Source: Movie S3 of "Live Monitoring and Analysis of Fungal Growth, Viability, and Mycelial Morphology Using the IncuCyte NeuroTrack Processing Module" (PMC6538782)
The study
The authors take NeuroTrack (NT), image-analysis software made to trace neurites in an automated time-lapse microscope, and test whether it can measure hyphal length and branching in pathogenic yeasts and molds, including under antifungal drugs.

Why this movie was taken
It belongs to the antifungal drug tests, combining NT tracing with a cytotoxicity dye. Spores of the mold Rhizopus arrhizus (clinical strain 749, 2,000 per well of a 96-well plate) were seeded in RPMI plus 2% glucose at 37°C. Left column: untreated. Right column: 16 µg/ml isavuconazole, a triazole antifungal. Top row: phase contrast plus Cytotox Green (250 nM), a dye kept out of viable cells that enters when membrane integrity is lost and labels DNA (green). Bottom row: phase contrast with the NT mask (pink), marking what the software detects as hyphal filaments. 10× objective, one image every 2 h for 24 h, clock in each panel; no scale bar seen in the supplied frames.

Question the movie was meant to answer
How do fungal growth and Cytotox Green staining compare over 24 h with and without isavuconazole, and what does the NT mask pick up?

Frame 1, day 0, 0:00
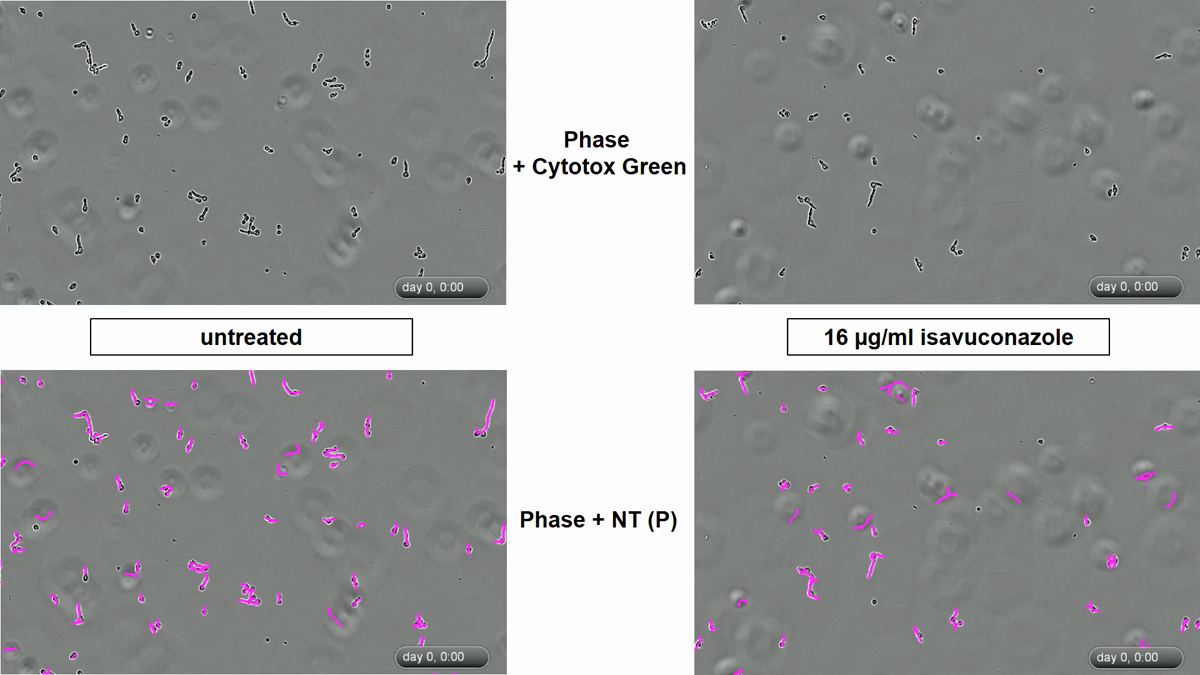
Rhizopus arrhizus grows from sporangiospores that swell, pick a pole and push out a germ tube. In this mold the tube is known to extend at its tip, where secretory vesicles deliver new membrane and wall, and to become a branching, largely septum-free hypha in which many nuclei share one cytoplasm. Isavuconazole blocks CYP51, the lanosterol 14α-demethylase needed to make ergosterol, so it should starve the expanding membrane of its proper sterol. Because existing ergosterol must first be diluted, I would expect growth to slow after a delay rather than stop at once. Cytotox Green then asks a separate question: whether cells merely stall or also lose membrane integrity.

At clock zero, germination is already under way in both wells: single round spores and small clusters lie beside spores carrying short germ tubes, a few of them several spore lengths long. Some development therefore preceded the first image, and the drug will act on germlings as well as spores. No Cytotox Green signal is visible, so membranes appear intact in both wells. The NT mask follows germ tubes but also marks compact spores and edges of out-of-focus bodies, so its starting value overstates true hyphal length.

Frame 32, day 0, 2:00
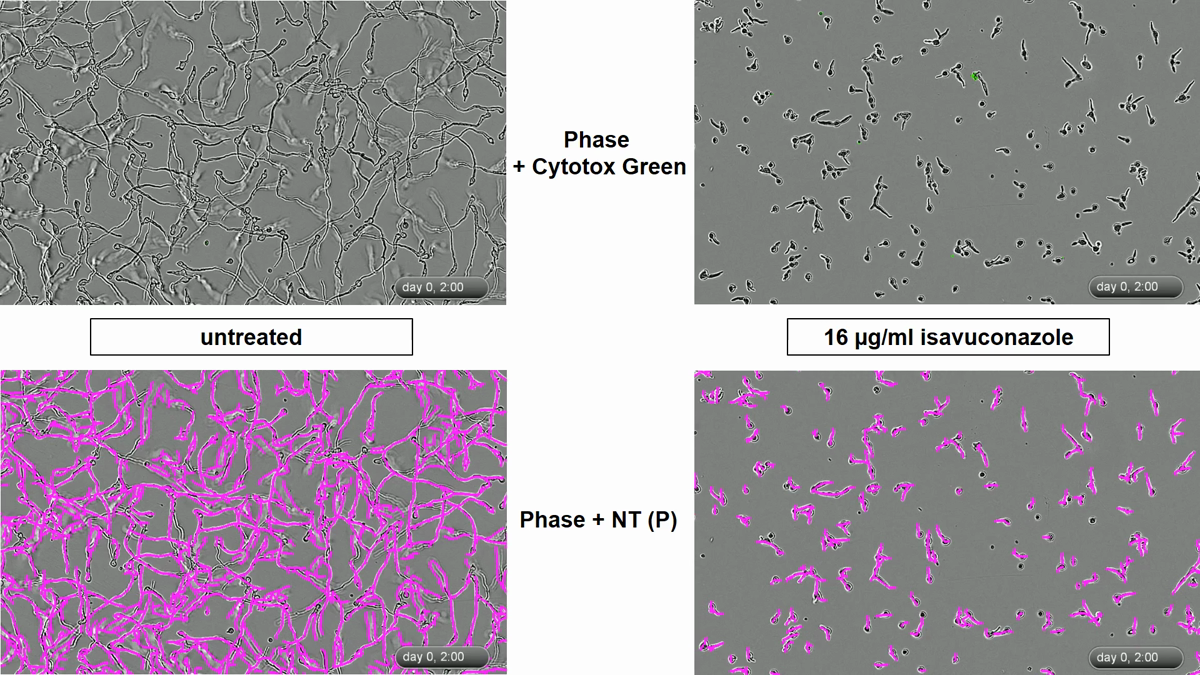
The untreated germlings have switched to sustained tip extension: within 2 h their tubes have become long, mostly even-width hyphae, many spore diameters long, that cross into a loose mesh. Some grow out of the focal plane. In isavuconazole the germlings remain short and stubby, several with more than one projection, but they have not stood still. One germling that can be recognised from 0:00 has roughly doubled its total tube length, adding a branch near its old tip and a new tube from the spore body. Polarity and tip growth therefore continue for part of these 2 h at a much lower yield, which fits the delay I expected: existing ergosterol supports some extension while it is diluted, and sterol-poor tips probably cannot sustain more. Drug exposure before the first image could also contribute.

Cytotox Green marks only one obvious treated germling plus a few faint specks, so inhibition precedes widespread membrane failure. Far more treated cells are now in focus while the blurred bodies are gone, suggesting spores settled; part of that well's mask increase is arrival, not growth. The NT mask follows most untreated hyphae but misses segments and traces defocused ones imprecisely.

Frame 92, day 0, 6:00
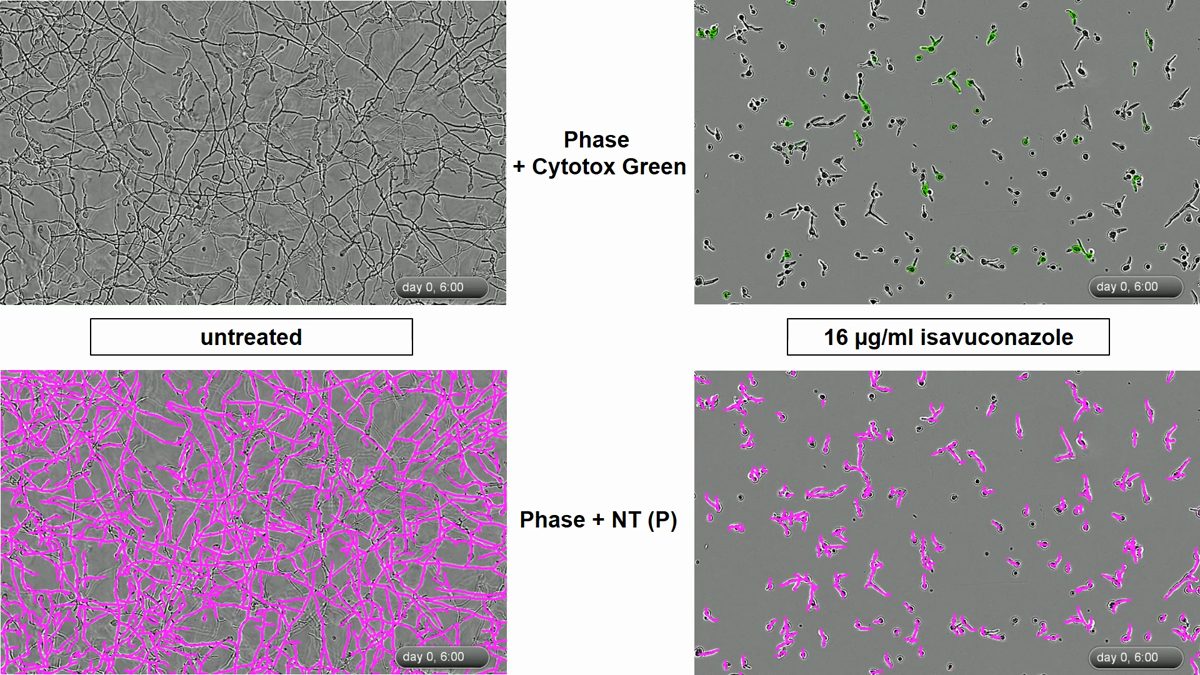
The treated germlings have separated two effects of isavuconazole: growth arrest first, loss of membrane integrity later. They keep nearly the same stubby outlines from 2:00 onward, yet Cytotox Green stays confined to one or two until 4:00 and then appears in a sizeable minority by 6:00, in compact spores as well as germlings. Lysis is therefore not what stopped elongation. Ergosterol depletion and buildup of 14α-methylated sterols probably weaken the membrane until some cells leak; the unstained majority may be alive but stalled.

The untreated hyphae keep extending and now bear short side branches, so new tips add to a denser mesh. They show no clear Cytotox Green, so crowding has not yet compromised membranes.

The untreated NT mask densifies but misses many defocused hyphae and so underestimates the mycelium, most obviously at 4:00. In the drug well it barely changes as cells stain: it reports shape, not viability.

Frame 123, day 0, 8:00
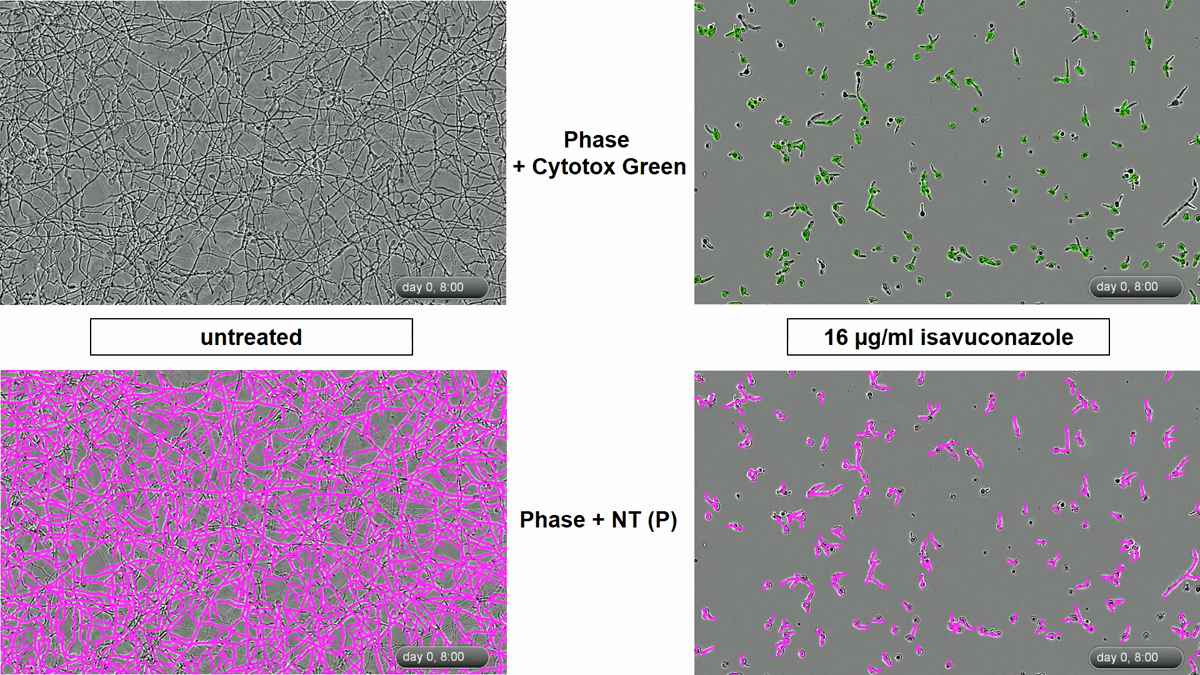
Membrane failure in the isavuconazole well has gone from about a third of cells to about four in five in 2 h, so the stall seen at 6:00 was, for many, a stage before leakage. Cytotox Green now marks most compact spores and germlings, while their outlines hardly change. Such a steep rise suggests that cells exposed together reach a shared limit of sterol damage at similar times, although slow dye build-up to a detectable level could sharpen it. Azoles mostly only halt growth in yeasts, but in the mold Aspergillus fumigatus growth arrest is followed hours later by killing, through abnormal wall deposits that end in membrane rupture [PMC6078979]; Rhizopus shows the same order here, though nothing in this movie reports the wall. In many germlings the signal is strongest in the rounded spore body, perhaps because nuclei cluster there. A few cells, including one of the longest germlings, remain largely unstained.

The untreated mycelium keeps filling its gaps with hyphae and branches, still without clear Cytotox Green. Its NT mask rises accordingly but cannot resolve every crossing or defocused hypha. The treated mask dips only slightly and still traces most stained germlings while missing some round spores, so the dye carries the information about death.

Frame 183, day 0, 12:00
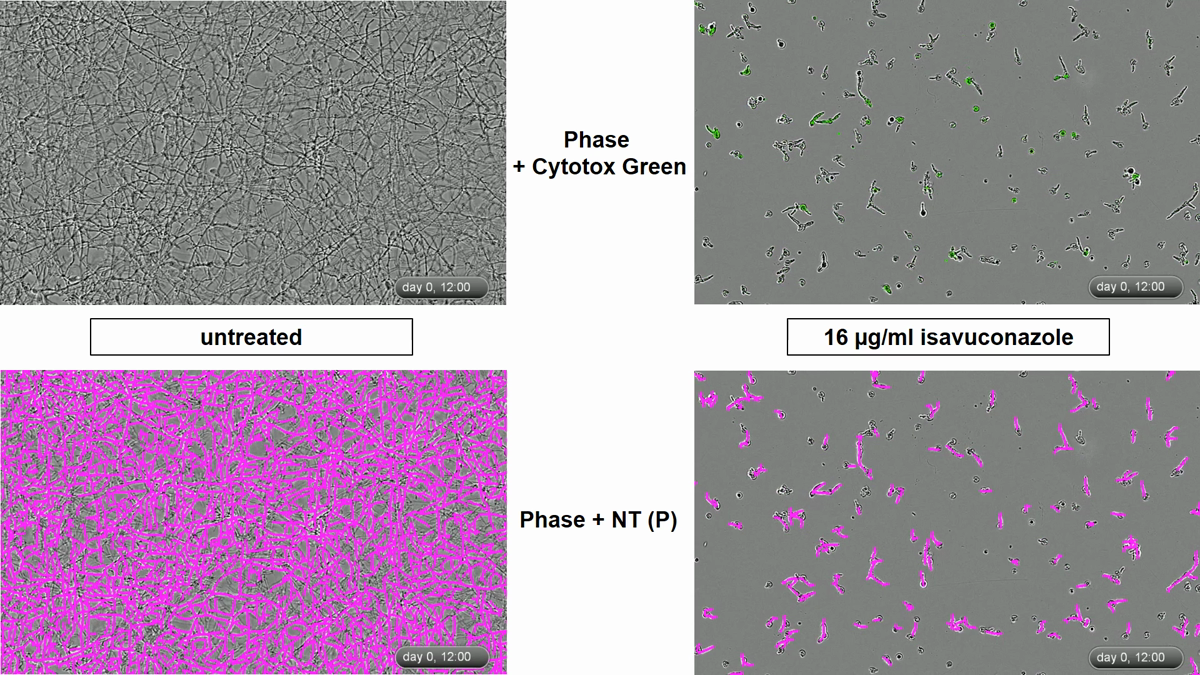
The isavuconazole-treated cells have passed the peak of Cytotox Green staining: about half carry signal at 10:00 and about a third at 12:00. Over the same hours most cells turn from dark and dense to pale, grainy outlines. Recovery is therefore unlikely: the cells that lose the dye have also lost cytoplasmic density, and none resumes tip growth. More probably their cytoplasm and DNA are leaking out or being digested, leaving wall-bound shells; bleaching or dye loss could contribute. The longest germling shows how brief the window can be: unstained at 8:00, it carries signal in its spore body and tube at 10:00 and has almost none at 12:00. A late count would miss it. A small set of cells stays dark, dense and unstained, including round cells in two clusters and a few short germlings; these are the likelier survivors.

The untreated mycelium packs in more hyphae, mainly by 10:00, with less obvious gain afterwards and no clear Cytotox Green. Its growth may be slowing, but the NT mask is nearing saturation and overlapping hyphae hide further extension. In the drug well the mask shrinks by about a fifth as cells pale, without any shortening of their outlines, yet still traces many dead filaments as length.

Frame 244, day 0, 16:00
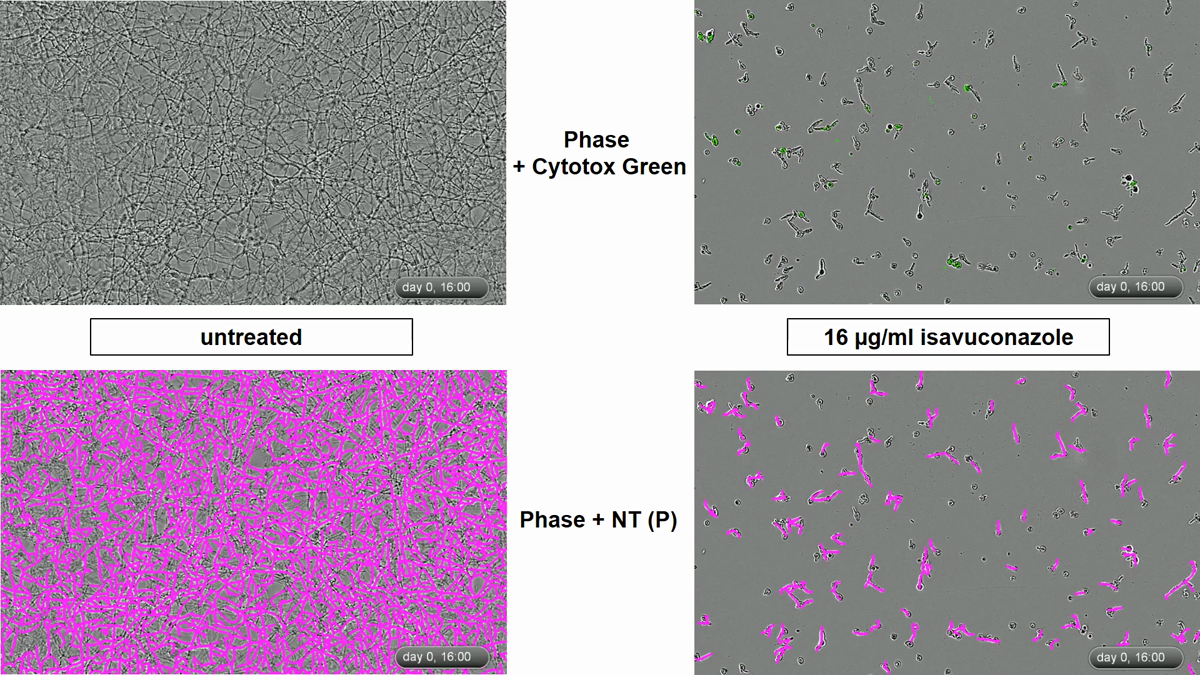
The untreated mycelium has moved from filling space toward a plateau: its coverage barely rises after 12:00, although hyphae still shift and replace one another within it. By 16:00 many hyphae look thinner and more granular than in the open mesh at 8:00, with dark beads along them. Nutrient or oxygen limitation in the crowded well probably slows the tips, while older, largely septum-free hyphae may be vacuolating or moving cytoplasm elsewhere. A focus shift or growth above the imaged plane could give a similar look. No clear Cytotox Green appears, so this is not evidence of widespread membrane failure. The NT mask stays level at a little over half the field, so at this density it no longer reports length gained.

Most isavuconazole-treated germlings remain arrested as pale shells, the longest among them, and still fewer carry signal. Some deaths come late: in a cluster whose other cells stained and faded earlier, a round cell unstained at 12:00 is positive by 14:00, and one single spore, dark until 14:00, is stained at 16:00. The few dense, unstained cells differ from the rest: in one cluster two of them are slowly getting larger and rounder without putting out a tube. They probably keep intact membranes and some metabolism, so arrest of tip growth is not the same as death in every cell. The mask persists on the empty shells, as it would on living filaments.

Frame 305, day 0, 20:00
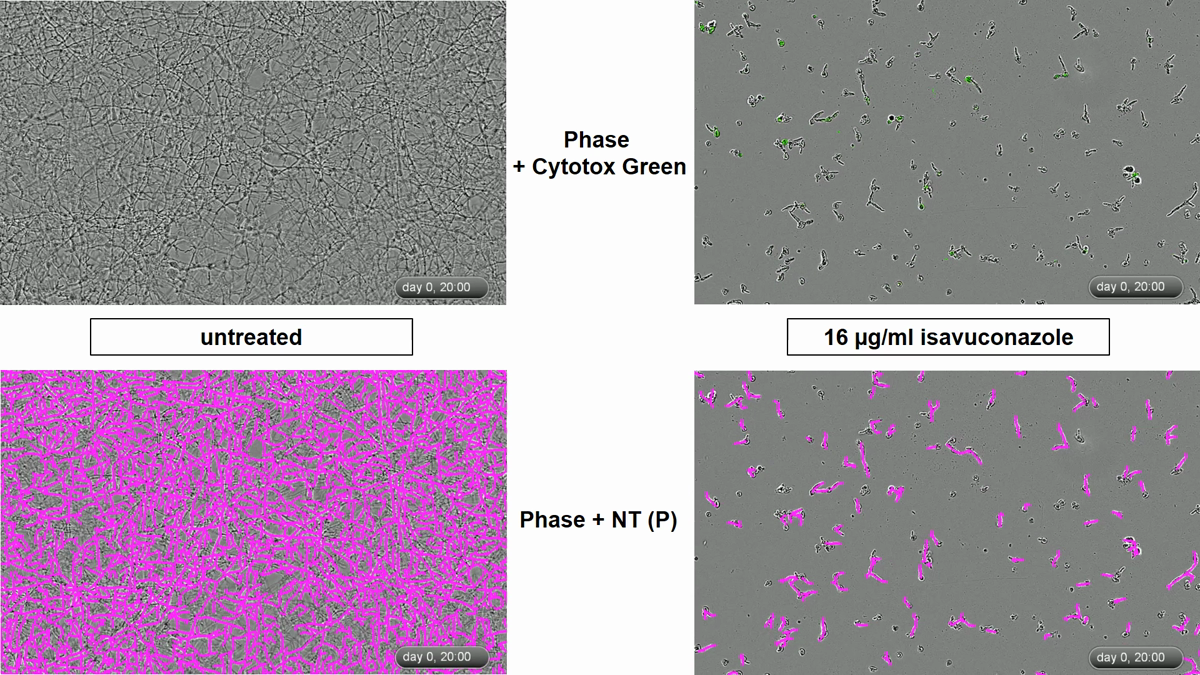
The isavuconazole-treated cells now follow two courses. Most are pale shells whose outlines do not change, and the overall Cytotox Green signal keeps thinning. A few late deaths continue: the clearest is a short germling with a single tube, whose spore body was dark and unstained at 16:00; by 20:00 it has lost that contrast and carries signal. Loss of dense cytoplasm together with dye entry fits membrane failure after many hours of arrest, so this cell was stalled rather than dead. The other course is swelling: in one cluster two dense, unstained cells have become visibly larger and rounder since 16:00. They may be survivors that still add membrane and wall but cannot polarize it into a tip, or cells taking up water before they fail.

The untreated mycelium shows no net filling, and the same hyphae can now be followed between images almost as well as the arrested cells, so extension has nearly stopped in the imaged plane. Many hyphae look faint, with dark beads at crossings and along filaments, as if cytoplasm were condensing or withdrawing from older stretches; a focus shift remains possible. Absence of clear Cytotox Green argues against mass lysis. The NT mask covers about the same area as at 16:00, with its gaps in different places, so it is sampling an unchanged mesh. Fine particles are accumulating in the drug well; drug precipitate, cell debris or a contaminant could produce them.

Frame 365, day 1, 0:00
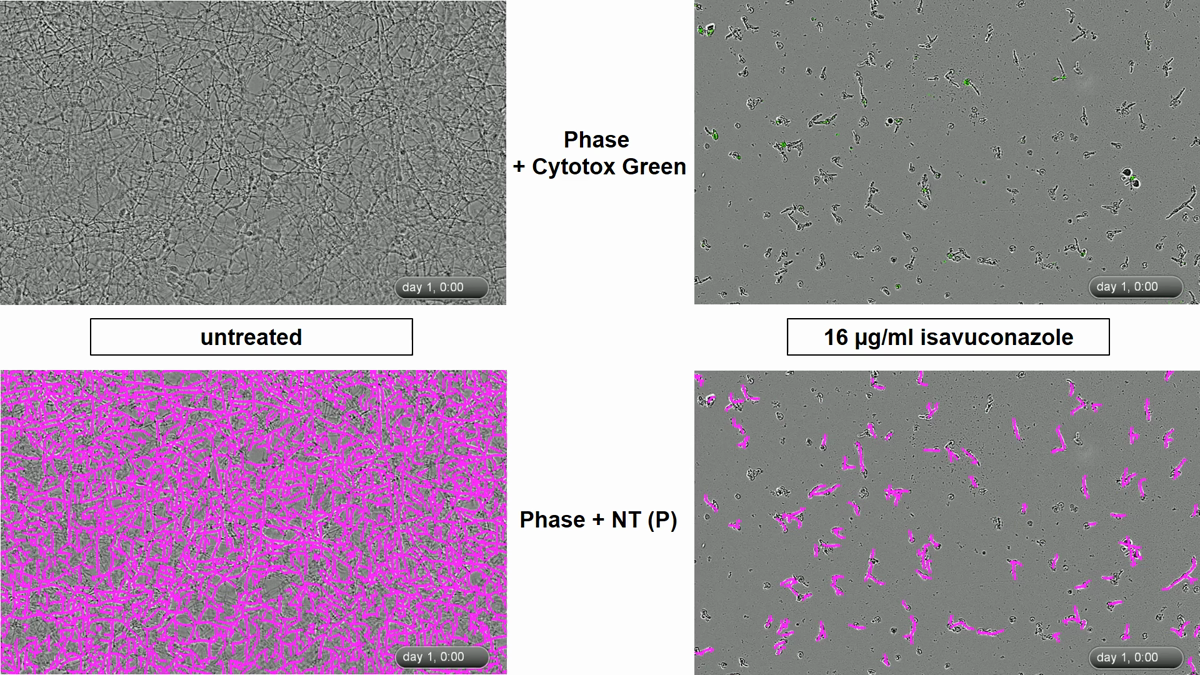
The two wells end in different kinds of standstill. The untreated mycelium has filled its space and stopped visibly extending: the same hyphae and open spaces persist from 20:00, with lower contrast but no clear Cytotox Green. It is probably resource-limited, with cytoplasm thinning in older hyphae, though focus may contribute and dormancy cannot be told from slow decline.

Most isavuconazole-treated germlings keep their stubby, pale outlines. The short germling stained at 20:00 is already pale and dye-free at 22:00, and another late one stains at 22:00 and is blank now. Their dense contents disappear with the signal, which fits loss of cytoplasm and DNA inside persistent walls rather than recovery. A handful of round cells are still dense and unstained. The largest is about a third wider than at 14:00, so these, rather than the empty germlings, are the cells that could still be alive. Fine particles are now abundant in this well, several times more than at 20:00; their origin is unknown.

NT mask gaps shift across an almost unchanged mycelium, and the mask gains or loses segments on static treated germlings. These are detection changes. The mask therefore separates extensive growth from early arrest, while Cytotox Green shows when arrested cells leak, provided its peak is caught.

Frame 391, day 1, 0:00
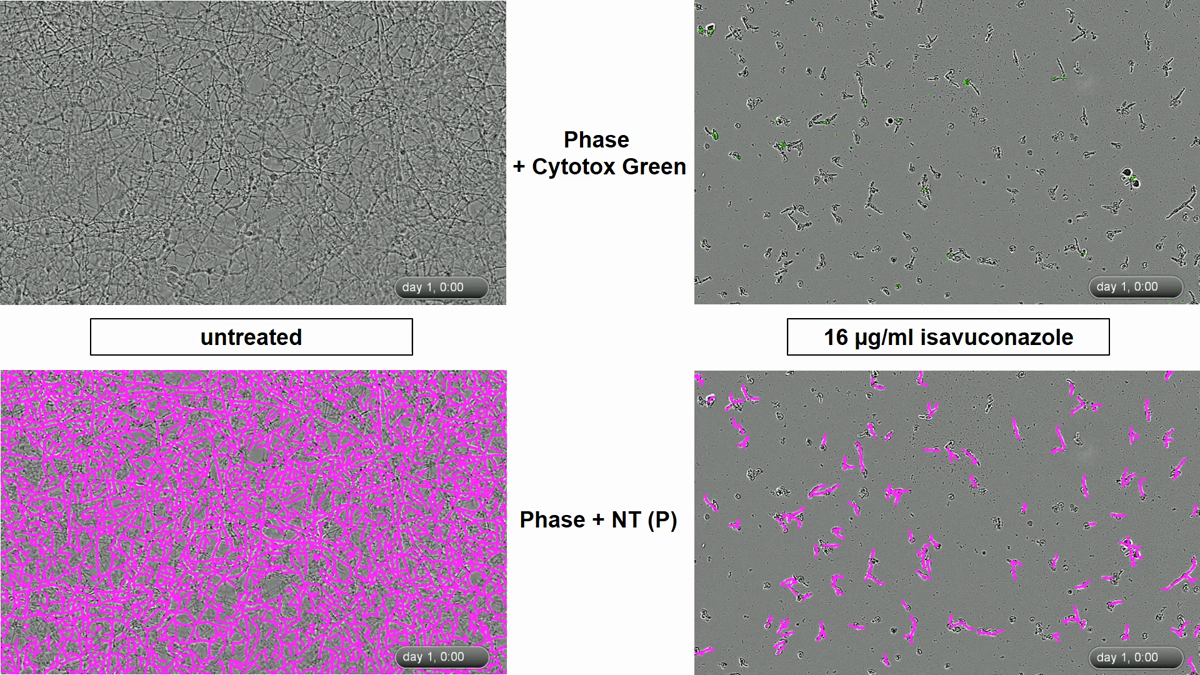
Neither well has changed, because the clock still reads day 1, 0:00 and every hypha, stained cell and NT mask segment matches the previous frame: this is the same final image held, with no biological time passing. It therefore adds no evidence that the untreated mycelium has stopped growing or that the isavuconazole-treated germlings are stable. Those readings rest on the earlier 2 h images.

The end state stands as described: a dense, untreated mycelium without clear Cytotox Green, and short, arrested germlings of which only a few still carry signal. Most of the unstained treated cells, including the longest germling, took up the dye earlier and are now pale, so they are probably dead. The open question is the few dense, swollen, never clearly stained round cells; washing out the drug and watching for renewed tip extension would show whether they are alive.

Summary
*Rhizopus arrhizus* grows by extending polarized tips, which need a steady supply of membrane. Both wells begin with spores and short germ tubes. Untreated germlings form long hyphae by 2:00 and a branched mesh by 6:00. The mesh is dense by 12:00 and its coverage then plateaus, with hyphae nearly static from about 18:00, probably from resource limitation. They look thinner and beaded by 16:00 and lose contrast towards the end, without clear Cytotox Green signal.

Isavuconazole, known to block CYP51 and so ergosterol synthesis, allows a little tube growth up to 2:00 and almost none afterwards. Membrane integrity fails later: very few cells are stained until 4:00, about a third at 6:00 and about four in five at 8:00. From 10:00 the signal thins and the cells turn from dark to pale while their outlines remain, so dead cells probably lose cytoplasm and stainable DNA inside persistent walls. A few dense cells stain as late as 14:00–22:00, and a handful of others swell without staining.

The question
The movie answers clearly for growth and largely for death. Untreated hyphae cover the field without clear Cytotox Green, whereas treated germlings are restrained by 2:00 and staining peaks at 8:00, then declines (6:00, 12:00, 20:00, day 1, 0:00). Arrest therefore precedes detectable leakage, as reported for azoles in *Aspergillus fumigatus* [PMC6078979]. Nearly every treated cell or cluster is stained at some time, often in only one or two images, so a count at 24 h would greatly underestimate death. The longest germling, for example, is stained only at 10:00. The NT mask picks up hyphae and germ tubes, separating the wells well by 2:00. It also marks spores and out-of-focus bodies at 0:00, misses defocused hyphae, saturates by about 12:00 at just over half the field and still traces dead filaments. It is not a viability measure, though it shrinks by about a third between 4:00 and 12:00 as treated cells pale. Only one field per condition is shown.

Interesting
1. Cytotox Green fades from treated cells that stay in place, and their dense contents go too. Nucleases may digest DNA, or fragments may leak out; bleaching is possible but would not by itself explain the pallor. I am confident of the fading and paling, less of the cause. Re-adding dye late, varying light exposure and labelling nuclei independently would test this.

2. A few treated round cells, notably two in one cluster, stay dark and unstained and swell from about 14:00–16:00 to day 1, 0:00. They may be survivors expanding evenly because they cannot polarize, or dying cells taking up water. I am confident of the enlargement, unsure of viability. Single-cell size tracking, wall-synthesis labelling and drug washout would distinguish these.

3. Untreated hyphae become faint and beaded without clear dye signal. Cytoplasm may be withdrawing or vacuolating under starvation, but focus drift could contribute; confidence is low to moderate. Vacuole and nuclear markers, focal stacks and fresh medium would test it, with killed mycelium confirming that the dye detects death at this density.

